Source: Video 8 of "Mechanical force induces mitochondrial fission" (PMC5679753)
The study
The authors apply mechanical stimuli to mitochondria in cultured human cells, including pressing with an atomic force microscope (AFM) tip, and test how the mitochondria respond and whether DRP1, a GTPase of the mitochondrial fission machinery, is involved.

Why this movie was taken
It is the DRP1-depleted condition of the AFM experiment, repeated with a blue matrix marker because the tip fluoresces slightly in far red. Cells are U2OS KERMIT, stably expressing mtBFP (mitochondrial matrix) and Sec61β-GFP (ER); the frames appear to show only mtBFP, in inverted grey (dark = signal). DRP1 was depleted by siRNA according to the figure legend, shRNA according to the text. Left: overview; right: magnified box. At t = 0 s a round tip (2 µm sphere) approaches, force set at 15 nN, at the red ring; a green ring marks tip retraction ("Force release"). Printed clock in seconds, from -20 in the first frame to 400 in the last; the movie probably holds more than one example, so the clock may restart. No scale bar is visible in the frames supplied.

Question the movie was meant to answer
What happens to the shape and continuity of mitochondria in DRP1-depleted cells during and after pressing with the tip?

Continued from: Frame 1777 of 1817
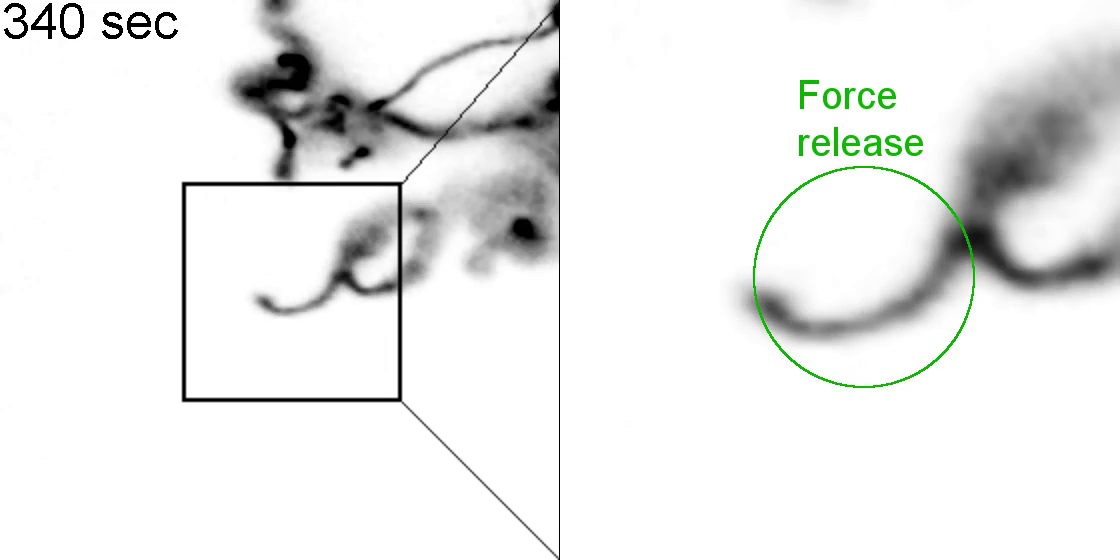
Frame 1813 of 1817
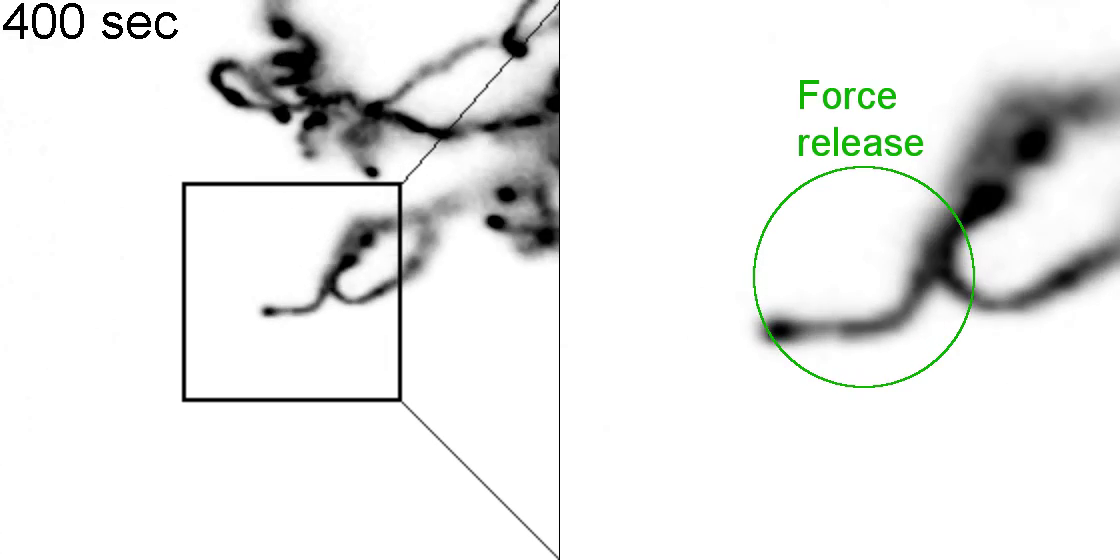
The pressed limb narrows once more after the tip is lifted, then refills, so it can constrict and recover without applied force. Its evenness was brief: from 360 s matrix collects at the distal end and nearer the junction, leaving a pale middle, and by 380 s a neck with barely any mtBFP sets off a distal bead. The gap shortens by 390 s and carries clear signal at 400 s, while the bead stays in line with the limb as its end shifts. That favours a surviving narrow tubule, pearled perhaps by residual tension or an inner-membrane contraction, though scission and quick re-fusion cannot be excluded.

The junction also shifts into the former contact, probably pulled by cytoskeletal attachments. Two matrix swellings sharpen on the limb toward the cell body as focus returns, so the earlier loss of its swelling was at least partly defocus.

Across the two examples followed here, pressing deforms DRP1-depleted mitochondria and thins their matrix, yet neither shows a lasting break at the contact. This fits a role for DRP1 in completing force-induced division, though the movie alone, without DRP1-containing controls, cannot prove it.

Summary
Mitochondrial shape balances fusion against division; DRP1 normally assembles around tubules and constricts them. In these DRP1-depleted U2OS cells, mitochondria form long tubules, around dense clumps in one cell. The notes follow two examples (the movie's second and third). In an earlier one, the pressed tubule thinned at 0 s to a faint thread by 10 s, refilled gradually to 280 s and was continuous after release at 290 s.

In the first followed here, pressing thinned the mtBFP-labelled matrix under the tip at 0 s, and both flanks pearled by 10 s. The beads smoothed by 50 s, and a matrix bridge filled along the contact's edge by 230 s. Stronger pearling at 290 to 300 s had reversed by 330 s. After release, marked by 390 s, a small bead formed and merged again by 500 s.

In the second, the pressed limb lost most matrix signal by 0 to 10 s, leaving a distal bead. A thin thread joined them by 110 s and filled at 300 s, just before release was marked at 310 s. The limb necked at 380 s and refilled by 400 s. Surviving narrow tubules, with matrix displaced and returning, explain this most simply.

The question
In all examples, DRP1-depleted mitochondria thin and bend during pressing, often pearl, and end with an apparently continuous matrix path past the contact. Frames at 10, 230, 300, 330 and 500 s show this in the first followed; those at 10, 110 to 250, 300, 380 and 400 s show it in the second. The movie answers the question partly. Shape change and final matrix continuity are clear, but transient gaps could be emptied tubules or scission with quick re-fusion, because mtBFP does not report membranes, and focus shifts in the second example. In the study's Video 7, also DRP1-depleted, one matrix gap at 0 s is spanned by a thin outer-membrane tubule, which favours emptied tubules. One tubule became free beside the clump by 350 s, possibly by division away from the tip. In the matched scrambled-siRNA recording (Video 11), the authors mark fission in all three examples; that contrast supports a role for DRP1, though both sets are small and selected.

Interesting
First, pearling recurs long after contact and even after release (250 s and 300 s; 460 to 490 s; 380 s in the second example). This could mean residual membrane tension or spontaneous inner-membrane contraction; in neurons, repeated matrix constriction depends on mitochondrial calcium entry and needs no DRP1 (PMC5472732). The recurrence is clear, the cause uncertain. Imaging a tension probe, matrix calcium and an outer-membrane marker, with unpressed controls, would separate them.

Second, the unpressed neighbour sends a branch that joins or touches the pressed tubule from about 30 s, reaches the clump by 200 s and again by 240 s, then disappears by 290 s. The thick neighbour itself pearls while the branch is out, at 170 and 250 s. This suggests pulling by motors or the ER, perhaps with matrix exchange. The two tubules also converge at their far ends and gain bridges by 370 s, so they may be one mitochondrion. I am confident of the movement but not of fusion. Photoactivating matrix GFP in one tubule, and depolymerising microtubules, would test each.

Third, the second example's thread stays thin for minutes, then fills within 10 s, just before marked release. A narrow lumen may open abruptly as compression eases. I am moderately sure, given defocus; z-stacks synchronised with AFM force traces and FRAP would test it.

